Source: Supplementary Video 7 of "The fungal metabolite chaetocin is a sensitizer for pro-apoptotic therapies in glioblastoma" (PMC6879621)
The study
The authors test whether chaetocin, a fungal metabolite that inhibits histone methyltransferases, changes how cultured human glioblastoma cells respond to agents that act on cell-death pathways, including the death-receptor ligands TRAIL and FasL.

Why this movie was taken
It belongs to a set of four (untreated control, chaetocin alone, FasL alone, both together). This one is the FasL-alone condition: U87MG human glioblastoma cells given FasL (200 ng/ml) without chaetocin. It is a single greyscale transmitted-light view with no fluorescent marker, taken with a 10x air objective on an inverted microscope at 37 °C and 5% CO2. Imaging began right after the drug was added, with a stated interval of 5 min. The stated length is 10 h, but the file has 288 frames, which at 5 min each would be about 24 h, so the total time is uncertain. No clock or scale bar is visible in the first and last frames.

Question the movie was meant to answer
How do the shape, attachment and survival of the cells compare over time under FasL alone, and if anything changes, when and in how many cells?

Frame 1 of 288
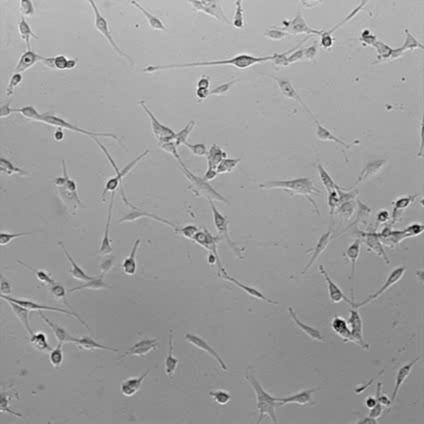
U87MG glioblastoma cells hold themselves flat and elongated through integrin adhesions to the dish and an actin and microtubule skeleton that supports long processes, which they use to crawl and contact neighbours. FasL tests whether an outside signal can dismantle that state. In sensitive cells, the ligand clusters the receptor Fas, which recruits FADD and caspase-8. Caspase-8 activates executioner caspases, either directly or by cleaving Bid and permeabilising mitochondria, and the cell then shrinks, blebs and detaches. Inhibitors such as c-FLIP and XIAP can stop the cascade, so having Fas does not guarantee death. Without chaetocin, this movie shows how far FasL alone can push these cells.

At this point the population is mostly attached and alive in appearance: most cells are spindle-shaped or bipolar, some stretch very long thin processes, and the flatter ones show a nucleus with nucleoli. They are sparse, with several small clusters and much open substrate. A minority are already compact, rounded and dark, some beside spread neighbours. Because imaging began right after FasL was added, these are probably a pre-existing background of dying, dividing or poorly attached cells, which a still image cannot separate. Any FasL effect must therefore appear as newly rounded cells beyond this baseline.

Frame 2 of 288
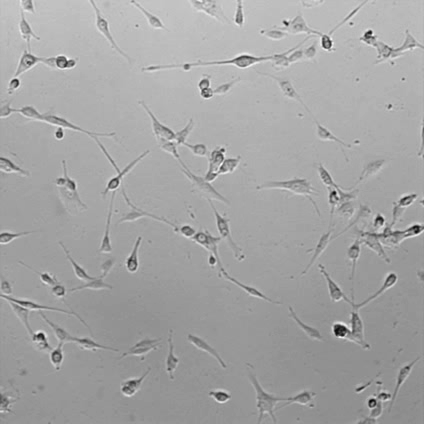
The U87MG cells are remodelling their processes, and the population remains attached with no wave of new rounding. The clearest change is in a cell at the end of a multi-cell contact on the right: it has lost its outer process and drawn its body into a pear shape, while its long inner process still reaches its neighbours. Near the upper left edge, a tapered cell has also shortened into a compact form. Both probably released adhesions at one end and pulled in by actomyosin contraction, which is quick enough for one interval (5 min, or about 2 min if the film lasts 10 h).

This is normal behaviour for crawling cells and can reverse. Fas-driven caspase execution usually takes longer to become visible, so these retractions are weak evidence for a FasL effect. The dark, granular rounded cell seen at the start persists beside a still-spread neighbour, consistent with pre-existing background.

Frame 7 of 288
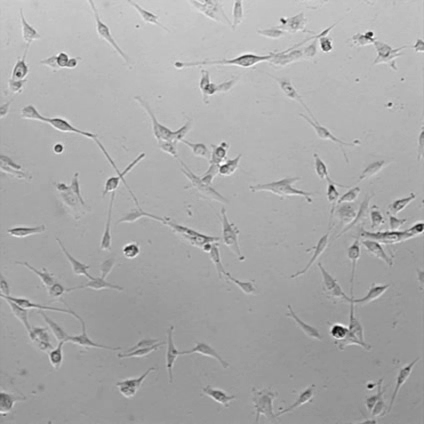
The U87MG population is mainly rebuilding its adhesions, while one isolated cell in the left-centre rounds up completely. That cell drew in its tail within one interval, passed through a lumpy, lobed shape, and then stayed compact and granular. Such an uneven outline fits apoptotic blebbing, perhaps caspase-driven, but mitotic rounding also removes adhesions quickly. One cell, this soon after FasL, cannot separate these or show a drug effect; division into two daughters or lasting fragmentation would.

Elsewhere several compact cells spread again: the pear-shaped cell on the right becomes a spindle, and rounded cells at both the upper and lower left flatten beside neighbours. Thus some of the early rounded cells were only weakly attached, not dying. Long processes also shorten at their free ends, probably by adhesion release and actomyosin pulling, while their cell bodies stay spread. The dark granular cell at lower right has not recovered.

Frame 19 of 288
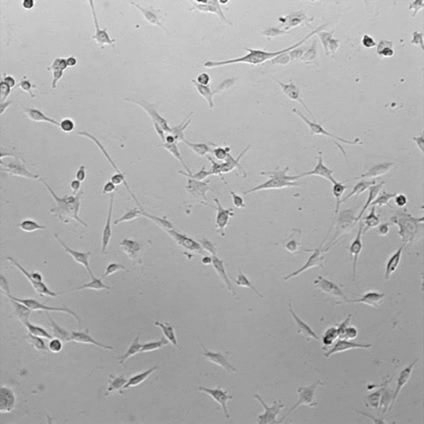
The U87MG population is still turning over its adhesions, and one cell in the left-centre, beside the long thin process, appears to divide. It withdraws a long arm, rounds up and stays spherical, then becomes two touching round bodies of similar size. Rounding to doublet takes about six frames: 30 min at 5 min per frame, but only about 12 min if the film lasts 10 h. Untreated U251 glioblastoma cells take about 50 min from rounding to chromosome segregation (PMC8306299), which favours the 5 min interval, though the daughters have not yet spread to prove it.

Rounding is also reversible. A small round cell that came free below the upper-left chain drifts across the dish, settles against a spread cell at frame 15, and puts out processes within one or two frames, so even complete detachment need not mean death. The isolated cell I suspected of blebbing has flattened again, and a dark cell near the top re-spreads.

New compact cells have appeared too: one in the upper-left chain and a branched cell at upper right. The lower-right dark granular cell is now lumpier with round bodies beside it, possibly fragments or a rounded neighbour. These remain a minority. Most cells stay attached, so any Fas-driven death is limited so far.

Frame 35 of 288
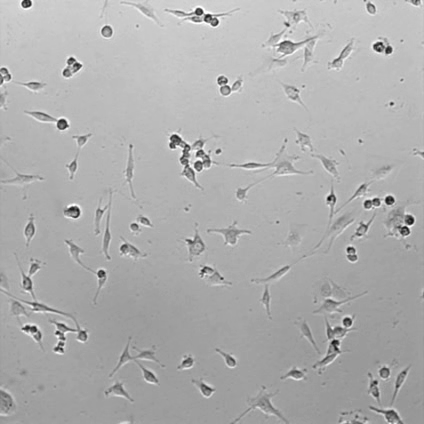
The U87MG population now shows proliferation and probable death side by side. The left-centre doublet I read as a division is confirmed: both daughters spread, stayed briefly linked and moved apart as spindles. On the right a round cell became an equal doublet by frame 34. FasL has therefore not stopped these cells from completing division or rebuilding adhesions. To the left, a second linked pair also spreads, but these are not sisters: one is the drifting round cell that had landed there and the other is the spindle it touched, so their thin bridge is a new contact between living cells.

In the central cluster, by contrast, elongated cells collapsed into dark, lumpy round bodies around frames 22 to 27, and many remain compact. Persistent fragmentation fits apoptosis better than mitosis, probably through Fas and caspase-8, though only the other conditions can show whether FasL caused it. Similar clumps at the upper and lower left may be dying or merely rounded.

A branched cell at left and a bipolar cell near the top have newly rounded; their fate is open. Most cells remain attached, so the apparent death is local, not a population-wide wave.

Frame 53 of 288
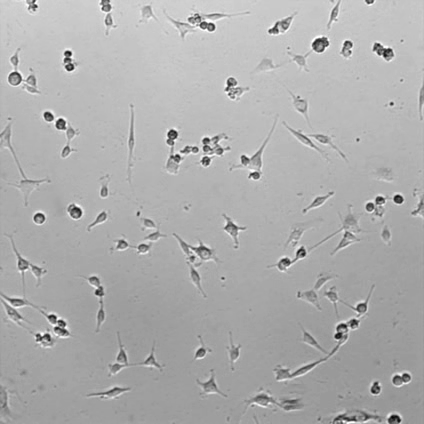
The U87MG population still contains two kinds of rounding: one that cells reverse and one that they do not. On the right, a spindle cell pulls into a ball and regains its spindle form within about six frames, and a cell near the centre rounds and then flattens again, so both kept working adhesions and cytoskeleton. By contrast, two elongated cells contacting a large spread cell right of the central cluster collapse by frame 38 and remain dark and compact, while the spread cell narrows but stays attached. The central cluster is still lumpy, with small fragment-like bodies, which supports apoptosis there.

The branched cell that had rounded at left has stayed round for 18 frames without dividing (90 min at 5 min per frame), making ordinary mitosis less likely; mitotic delay or death remains possible. A large branched cell at upper right has also rounded and become lobed, fate open. Fas-driven caspase activity could explain the persistent collapses, but most cells remain spread, so death is accumulating patchily.

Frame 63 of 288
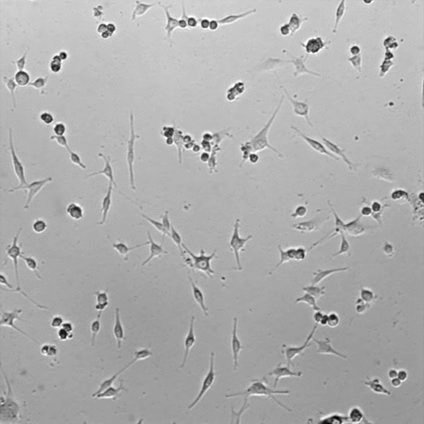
The U87MG cells keep most of their motile machinery while a minority stay collapsed, so death under FasL still looks selective rather than general. Just right of the large spread cell, one of two paired spindles contracts to a teardrop by frame 56, then re-extends along its partner. At left, two compact cells stretch into linked spindles, and several stubby or star-shaped cells below the centre become long and bipolar. Working adhesions and actomyosin drive these cycles, which argues against caspase execution in those cells.

Of the two collapsed cells beside the large cell, one breaks into a grape-like cluster and the other stays a ball, which strengthens apoptosis for the first; the large cell itself broadens. The central cluster also remains lumpy. At left, the formerly branched cell is still round, without division.

New rounding is scattered: an isolated spindle on the right balls up only after frame 61, and a small cell farther right rounds by frame 60. Their fates are open, since similar retractions have reversed.

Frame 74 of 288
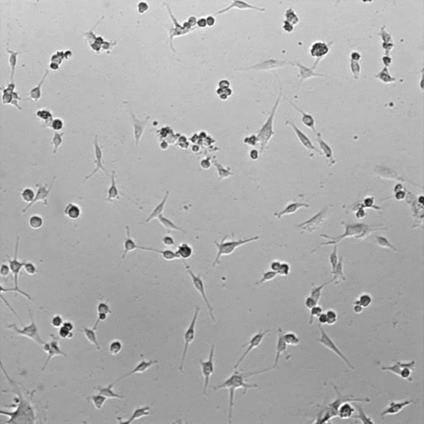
The U87MG population still splits into cells that recover from rounding and cells that stay collapsed, and one new cell may have joined the second group. A star-shaped cell below the centre is well spread at frame 65, is a dark, lumpy ball by frame 67 and remains so at frame 74. This fast, irregular, so far persistent collapse fits apoptosis, perhaps Fas-driven, but seven frames are too few to exclude recovery.

In the central cluster, attached processes shrink and small round bodies predominate, which strengthens death there, while one small cell spreads outward from its lower edge.

The two cells on the right whose rounding I left open have re-spread, so neither was dying. A multi-pointed cell near the collapsed one shortens its arms, then becomes polarised, showing working actomyosin and adhesions. At left, the formerly branched cell remains round without dividing. Two spindles, one at left and one at lower left, have newly rounded; mitosis, retraction and death remain possible.

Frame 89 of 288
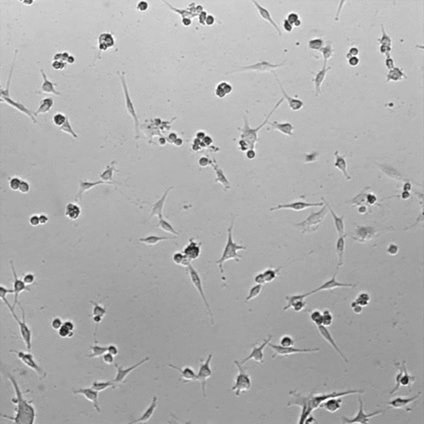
One U87MG cell that rounded last interval probably divided, while two other roundings on the left did not. The sphere at lower left becomes an equal doublet by about frame 84; its daughters are still round, so spreading must confirm this. The spindle that rounded at left never splits: it becomes one of a pair only because its neighbour rounds beside it at frame 80. Below them, a cell that has been a smooth sphere since about frame 37 cleaves at frame 78 into two uneven, blebbing bodies. After some 40 frames of rounding, over 3 h at 5 min per frame, this fits a failed or abnormal division, or death during mitotic arrest, better than normal cytokinesis.

The lobed mass at upper right, long rounded, turns ruffled at frame 87, then lifts out of focus and drifts off from frame 88. It has lost its attachment, whether dead or alive, and a single attached cell remains, linked to its neighbour. The clump at the left edge, by contrast, loosens into spindles.

Loss also strengthens elsewhere: part of the central cluster becomes pale, scattered fragments, probably late apoptotic breakdown, and the collapsed star-shaped cell stays dark and grows rougher. The formerly branched cell at left becomes lumpier without dividing. New rounding appears beside the star-shaped cell and at right, fates open. Many neighbours remain spread and motile, so any Fas-driven killing remains partial.

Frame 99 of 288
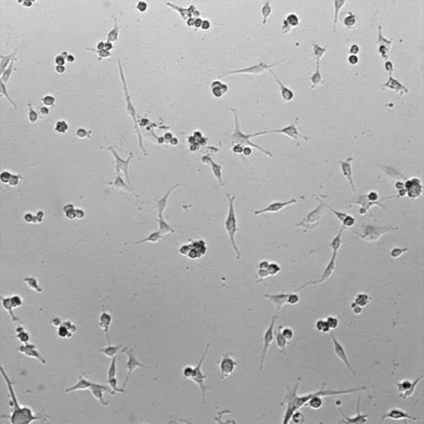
Several U87MG spindles touching already rounded cells lose their extended form this interval, so compaction is now spreading within contact groups. The long cell below the collapsed star-shaped cell keeps its tail until about frame 92, then is drawn into the dark clump by 94. A second spindle joins a nearby round pair just as fast, and linked cells at lower left become beaded by 91. Rapid adhesion release with actomyosin contraction would explain this. Fas-driven caspases could trigger it, but these collapses are too recent to call deaths. At the right edge a large lobed clump enters and comes to rest against compact cells by frame 97, so some of the round load arrives already clumped.

Recovery continues: the lower-left daughters elongate from about frame 94, confirming that division, the balled-up flat cell at right is broad again, and a lumpy clump at upper left opens into spread cells. Lumpiness alone was therefore weaker evidence for apoptosis than I implied.

The formerly branched cell at left resolves into about three round bodies, fitting fragmentation or an abnormal delayed division. In the left pair, the neighbour that rounded second extends short processes, so it still controls adhesion. The unevenly cleaved sphere below it shows three or four bodies, which supports death or failed division there.

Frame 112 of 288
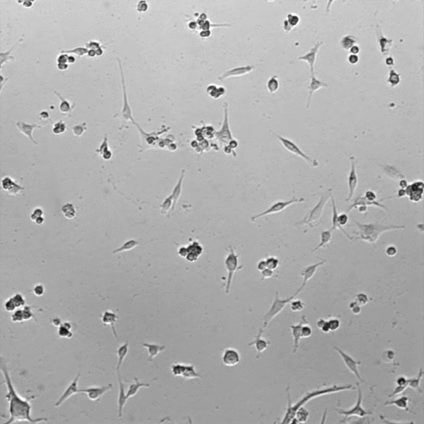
More U87MG cells collapse where they touch already compact cells, while others keep crawling. The small spindle below the central cluster becomes beaded by frame 103 and then merges into the cluster, and the linked cells at the left edge end as two dark, lumpy clumps. This persistence fits apoptosis in those groups, perhaps Fas-driven, but contact could also reflect clonal sisters sharing a fate, or loose cells sticking together.

The large cell beside the cluster lets go of its right-hand neighbour by frame 108 and pulls toward the cluster, and the freed neighbour becomes a spindle. The long thin cell reshapes its lower end against the fragments nearby. Both still control their adhesions. A mid-field spindle contracts, re-extends, then contracts again.

At left, one round triplet draws together into a single lumpy ball by about frame 101, so my reading of such bodies as separate fragments was too firm. New rounding includes a smooth sphere near the bottom, possibly mitotic.

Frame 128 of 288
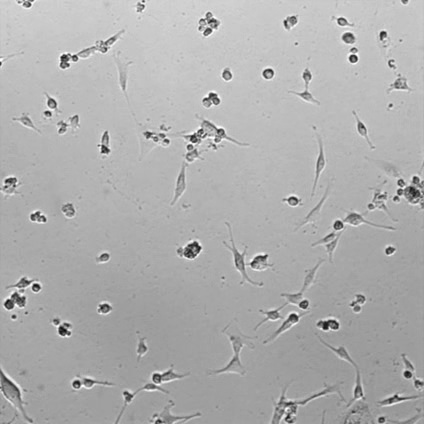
U87MG cells complete another division and reverse several collapses, so most still control adhesion under FasL. The smooth sphere near the bottom was mitotic: it stays round to frame 117, is a doublet by 120, and its daughters spread, still touching, by 128. Right of the centre, two spindles contract by frame 115 but regain long processes by 123 to 128. That full recovery fits adhesion release and actomyosin contraction, not caspase execution.

Recovery also reaches contact groups. Compact cells in the upper-left chain extend again, a three-bodied group below the centre opens a flattened margin, and a spread cell appears at the lower-left clump. I was too quick to favour apoptosis there for the whole group.

The dark clump left of the centre instead tightens into one lumpy ball, and the central cluster keeps its fragments although its large attached cell redirects its long process. These remain the better candidates for Fas-driven death. Three cells have newly rounded, two near the top and one right of the centre; mitosis, retraction or death remains possible.

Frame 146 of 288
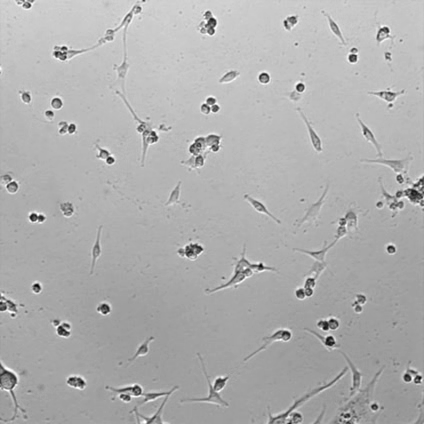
The large attached U87MG cell of the central cluster appears to divide, despite the fragments stuck to it. It withdraws its long process, is a big smooth ball by frame 135, keeps that form to 141, and splits in one interval into two equal round bodies at 142. Rounding to splitting takes seven frames, about 35 min at 5 min per frame, in line with the other divisions here. This is mitotic rounding rather than Fas-driven collapse, though the daughters have only begun to flatten by 146. The bridging cell also releases the cluster and retracts toward the left-hand fragments.

Elsewhere working adhesions win too: the cell that had rounded right of the centre cycles through spindle, ball and spindle, one of the two near the top flattens, and the upper-left chain stretches out to contact the long thin cell. Those roundings were not death.

Collapse returns at the lower-left clump, undoing the spreading I noted there, and chain members at right become round bodies. A round-and-spindle pair near the bottom left compacts by 134 and stays so. The lumpy ball left of the centre also persists, strengthening death there. The large lower-left cell is newly rounded, fate open.

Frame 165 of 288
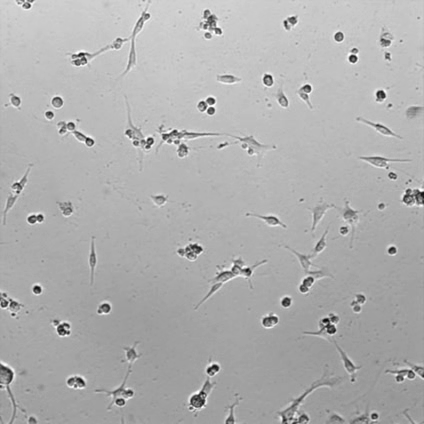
The central cluster's division is confirmed: both U87MG daughters flatten by frame 149, pull apart by 152, and at 165 are still joined by a long thin process, with the right-hand daughter well spread. Spreading needs rebuilt integrin adhesions and a working cytoskeleton, so FasL has blocked neither mitosis nor recovery in this cell. The daughters carry the old round bodies with them, which probably come from neighbours that did die.

Two rounded cells at the left edge likewise become linked spindles, and the bipolar spindle at left shortens by 152 and re-extends. The long thin cell below the upper-left chain breaks its contact by about 159.

Loss continues elsewhere: linked cells near the bottom pull together into a dark, lumpy ball by 152 that stays compact, perhaps through Fas-driven apoptosis, while the clump near the top stays a group of round bodies. A multi-pointed cell at upper right stays balled from about 161, and the teardrop-shaped cell becomes a two-lobed body by 163. Both fates are open.

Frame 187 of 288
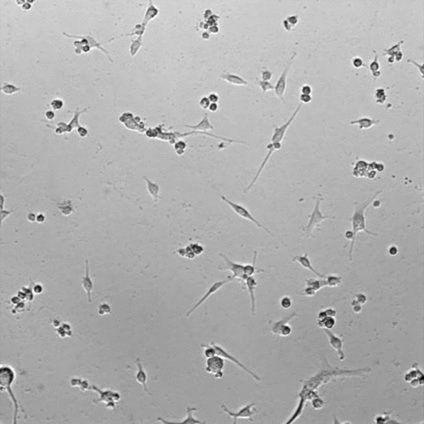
U87MG cells that still control adhesion are crawling and spreading with dark round bodies attached to them. The right-hand daughter of the central-cluster division loses its thin link by frame 175 and becomes a long bipolar spindle carrying two round bodies. The two-lobed body right of and below the centre flattens by frame 172, compacts again by 183 and re-spreads by 187, keeping one dark body at its side. These bodies could be dead neighbours or poorly attached living cells. A lumpy outline can therefore mix living and dead cells, so my readings of whole clumps as dying were too broad; even the dark ball near the bottom has a spindle extending beside it by 176.

A mid-field spindle balls up at 169 and recovers by 172, too reversible for execution.

Other cells lose their extended form: the tapered cell at the left of the central cluster contracts into a lumpy body by 187, and the linked lower-left cells compact by about 180. At right a long spindle snaps into a ball within one interval, at 166, as its adhesions let go, and hauls nearby round bodies to its side. It stays a smooth ball until 185 and is lumpy from 186. Fas-driven apoptosis is possible, but a delayed division or recovery is not excluded.

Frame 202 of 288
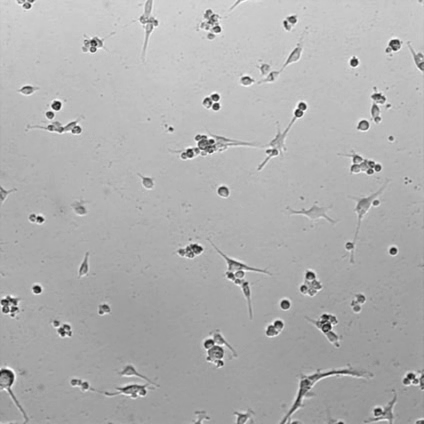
U87MG cells are now moving and gathering rounded neighbours through traction. The lumpy left part of the central cluster is drawn in by frame 192 and packed into one clump by 195, probably reeled in by actomyosin contraction in an attached partner. A living cell there then reaches right and by 202 contacts the bipolar spindle, which carries its round bodies along as it shortens. The tapered cell I saw collapse shows no recovery I can resolve, so apoptosis, perhaps Fas-driven, stays plausible.

Spreading from the lower-left linked cells and, by 202, from the right-hand lumpy cluster shows that neither group was wholly dying, correcting my reading of their losses.

Other cells lose their extended form. The spread cell right of and below the centre is a round pair by 192 and stays so; the left spindle of the multi-cell group compacts between 197 and 199; and the right-hand contact group spreads, then is lumpy by 202. A flat cell at right balls up by 189 and remains round; the mid-field spindle is newly round at 202. Mitosis, reversible rounding or death remains open for these two.

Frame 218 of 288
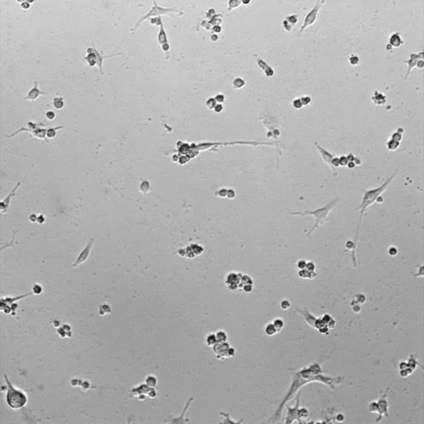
The U87MG population is both dividing and losing extended cells. The mid-field sphere I left open was mitotic: it stays round to frame 210, pinches irregularly at 211 to 213 and is an equal doublet by 215 to 218, its daughters not yet spread. That is about nine frames of rounding, some 45 min at 5 min per frame. At upper right, the flat cell that had balled up splits into two rough bodies at 205, also probably a division; they stay rounded while moving toward the right edge.

The multi-cell group below mid-field goes the other way. Its upper spindle collapses by 205 and its lower one is drawn in by about 210, leaving one lumpy clump. The lower-left linked cells and the group below the centre also lose their last processes by 215 to 218. Fas-driven apoptosis is possible, but similar clumps have reopened.

Other cells show working traction. The bipolar spindle sheds its distal pair of round bodies by 205, then flattens into a very thin sheet that still contacts its long-processed partner; whether this thinning is healthy spreading is unclear. A spindle near the top crawls away from its neighbours, the right-hand contact group re-extends a spindle, and the large lower-left cell withdraws its tail and repolarises, which argues against caspase execution there.

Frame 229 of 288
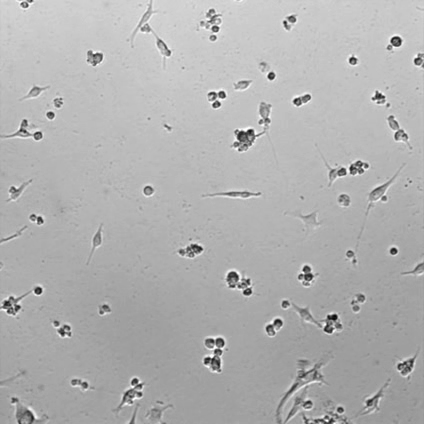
The mid-field U87MG daughters confirm their division: they begin flattening by frame 220 and form a long, closely paired spindle by 225 to 229. FasL has not prevented late mitosis or post-mitotic adhesion here. At upper right, the bodies left by the cell that split also lengthen into linked, flattening cells by 227 to 229, which supports division there too.

The long-processed cell of the central cluster holds its length until 223, then shortens sharply by 227. The whole load of round bodies is hauled toward its thin partner, probably because adhesions beneath the cluster gave way while actomyosin pulled against the far anchor. The partner thickens again by 229, so its thinning was reversible. The hauled bodies could be dead neighbours or rounded living cells.

Elsewhere, a sphere near the top flattens, and cells in two lower clumps re-extend, again showing that clumping need not mean death. Against this, branched cells at upper left and upper right lose their arms and become compact. A short cell near the top resolves into a pale body and a dark ball by 222 to 225. These may be Fas-driven deaths, but recovery remains possible.

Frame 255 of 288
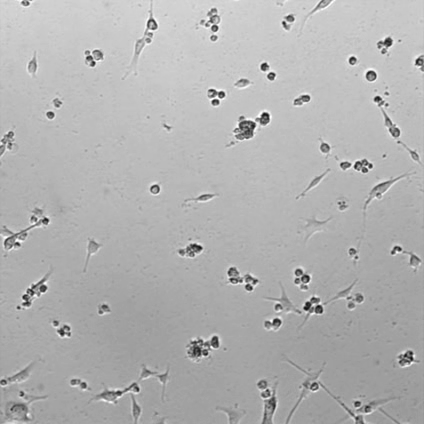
The U87MG mid-field division now yields two independently motile cells, so FasL has not stopped these daughters from separating or reattaching. They part by frame 238. One is probably the ball seen at 242 to 246 that re-extends into a spindle by 251 to 255, a reversible loss of adhesion rather than caspase execution. The linked cells at upper right, probably daughters as well, also stretch out into spindles.

Other cells lose ground. The thin partner of the central cluster is drawn into the clump by 233 and remains compact, so its thickening was not lasting recovery. A small dark sphere at the right, which had held its place and size for more than 100 frames, lengthens and becomes two bodies by 238. So long a rounding, about 10 h at 5 min per frame, makes ordinary mitosis unlikely and a dead or arrested cell breaking up more likely. A pale sphere on the right resolves into a few small bodies inside a faint outline, and the lower mid-field clump turns grape-like and granular; both fit late apoptosis, perhaps Fas-driven. The left-edge chain and a spindle at lower right also compact, with recovery still possible. Death remains patchy among cells that continue crawling.

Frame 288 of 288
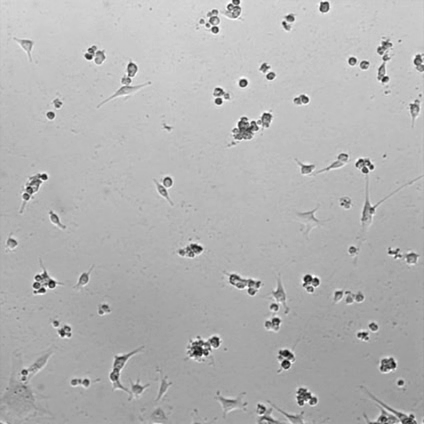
By the end, the U87MG population has settled into a mixed state: round bodies outnumber extended cells, yet the loss has stopped deepening. Cell material covers about a quarter less of the dish than near the start, and that share has not fallen further since about frame 218. Some round bodies are fragments or carried cells, and shape cannot separate them all from living cells.

Persistent collapse still fits apoptosis best: the central cluster and lower mid-field clump never reopen here, and round bodies at the right break into smaller pieces. A short cell and a spindle near the top round by about 271 to 277 and stay round, while the right-hand spindle contracts only by 288; their fates are open.

Survivors keep working adhesions and actomyosin. A spindle in the left-centre balls up by 263 to 266 and re-extends by 271, the large lower-left cell spreads broadly, and an attached partner probably tows a dark clump below the mid-field.

FasL alone thus accompanies gradual, asynchronous loss without eliminating motile cells. In the untreated control film, cells stay mostly spread and cover more of the dish by the end, so much of this loss is probably Fas-driven.

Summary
U87MG cells stay extended by coupling integrin adhesions to actin and microtubules. FasL can dismantle this through Fas, FADD, caspase-8 and executioner caspases, unless inhibitors such as c-FLIP or XIAP block the cascade. None of these molecules is visible here. Times below assume 5 min per frame. Six divisions support this: rounding to splitting took about 6 to 10 frames, 30 to 50 min, close to the 50 min reported for untreated U251 glioblastoma cells (PMC8306299). The film then lasts about 24 h rather than 10 h.

Most cells began spread, with a few already round. Elongated cells in the central cluster collapsed at about 2 h (frames 22 to 27), and by 4 h (frame 53) rounded bodies were scattered across the population. The area covered by cells nevertheless stayed near 26% of the field until about frame 90 (7.5 h). It fell to about 19% by frame 218 (18 h) and then levelled off, by which time round bodies outnumbered extended cells.

Meanwhile other cells divided at about 1, 3, 7, 10, 12 and 18 h (frames 15, 34, 84, 118, 142 and 211), and many rounded cells re-spread. The population therefore combined probable apoptosis, reversible rounding and continuing proliferation, with no synchronous wave of death.

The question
Under FasL alone, shape shifts from mostly spindle-shaped (frame 1) to mixed (frames 53 and 112) to mostly compact (frame 288). The first collapses come within about 2 h, and most of the net loss of spread area falls between about 7 and 18 h. Attachment is lost locally and often regained, as in frames 115 to 128, while many compact bodies remain on the dish. Survival is incomplete but clear: a late division is completed at frames 211 to 229, and spread cells remain at frame 288.

The companion films place this effect. In the untreated control, cells stay mostly spread and interlinked, and covered area rises from about 24% to 33%. With chaetocin plus FasL, it falls from about 28% to 14%, and nearly all cells are compact by about frame 128. FasL alone is intermediate, so it probably causes real but partial loss that chaetocin deepens. This rests on one field per condition.

The number of deaths cannot be given. Cells were not tracked exhaustively, clumps mix living and collapsed cells, and there is no death marker.

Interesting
First, many cells round up, even into lumpy shapes, and then re-spread (frames 87 to 97 and 115 to 128). One fully detached round cell drifts, lands and spreads again (frames 5 to 17). This could be weak adhesion, contractile cycling or recovery from sublethal caspase activity. I am confident of the reversibility, not the cause. A live caspase-3/7 reporter with a histone marker, with and without caspase inhibitor, would separate these.

Second, mitosis can look like collapse. The large central cell rounded at frame 135 among fragments, split at 142, and its daughters spread apart. Another cell stayed round for some 40 frames and then cleaved into blebbing pieces (frames 37 to 99), perhaps death after mitotic arrest. The first division is clear, the second reading is a guess. The same histone marker would test it.

Third, attached cells haul round bodies (frames 166 to 187 and 223 to 227), and collapse often involves touching cells (frames 91 to 112). The bodies may be dead neighbours or loosely attached living ones, and sisters may share similar levels of Fas-pathway proteins. Towing is fairly certain; the bodies' identity and the clustering are not. Annexin V with a membrane-impermeant dye, and lineage tracking with a spatial randomisation test against the control, would distinguish these.

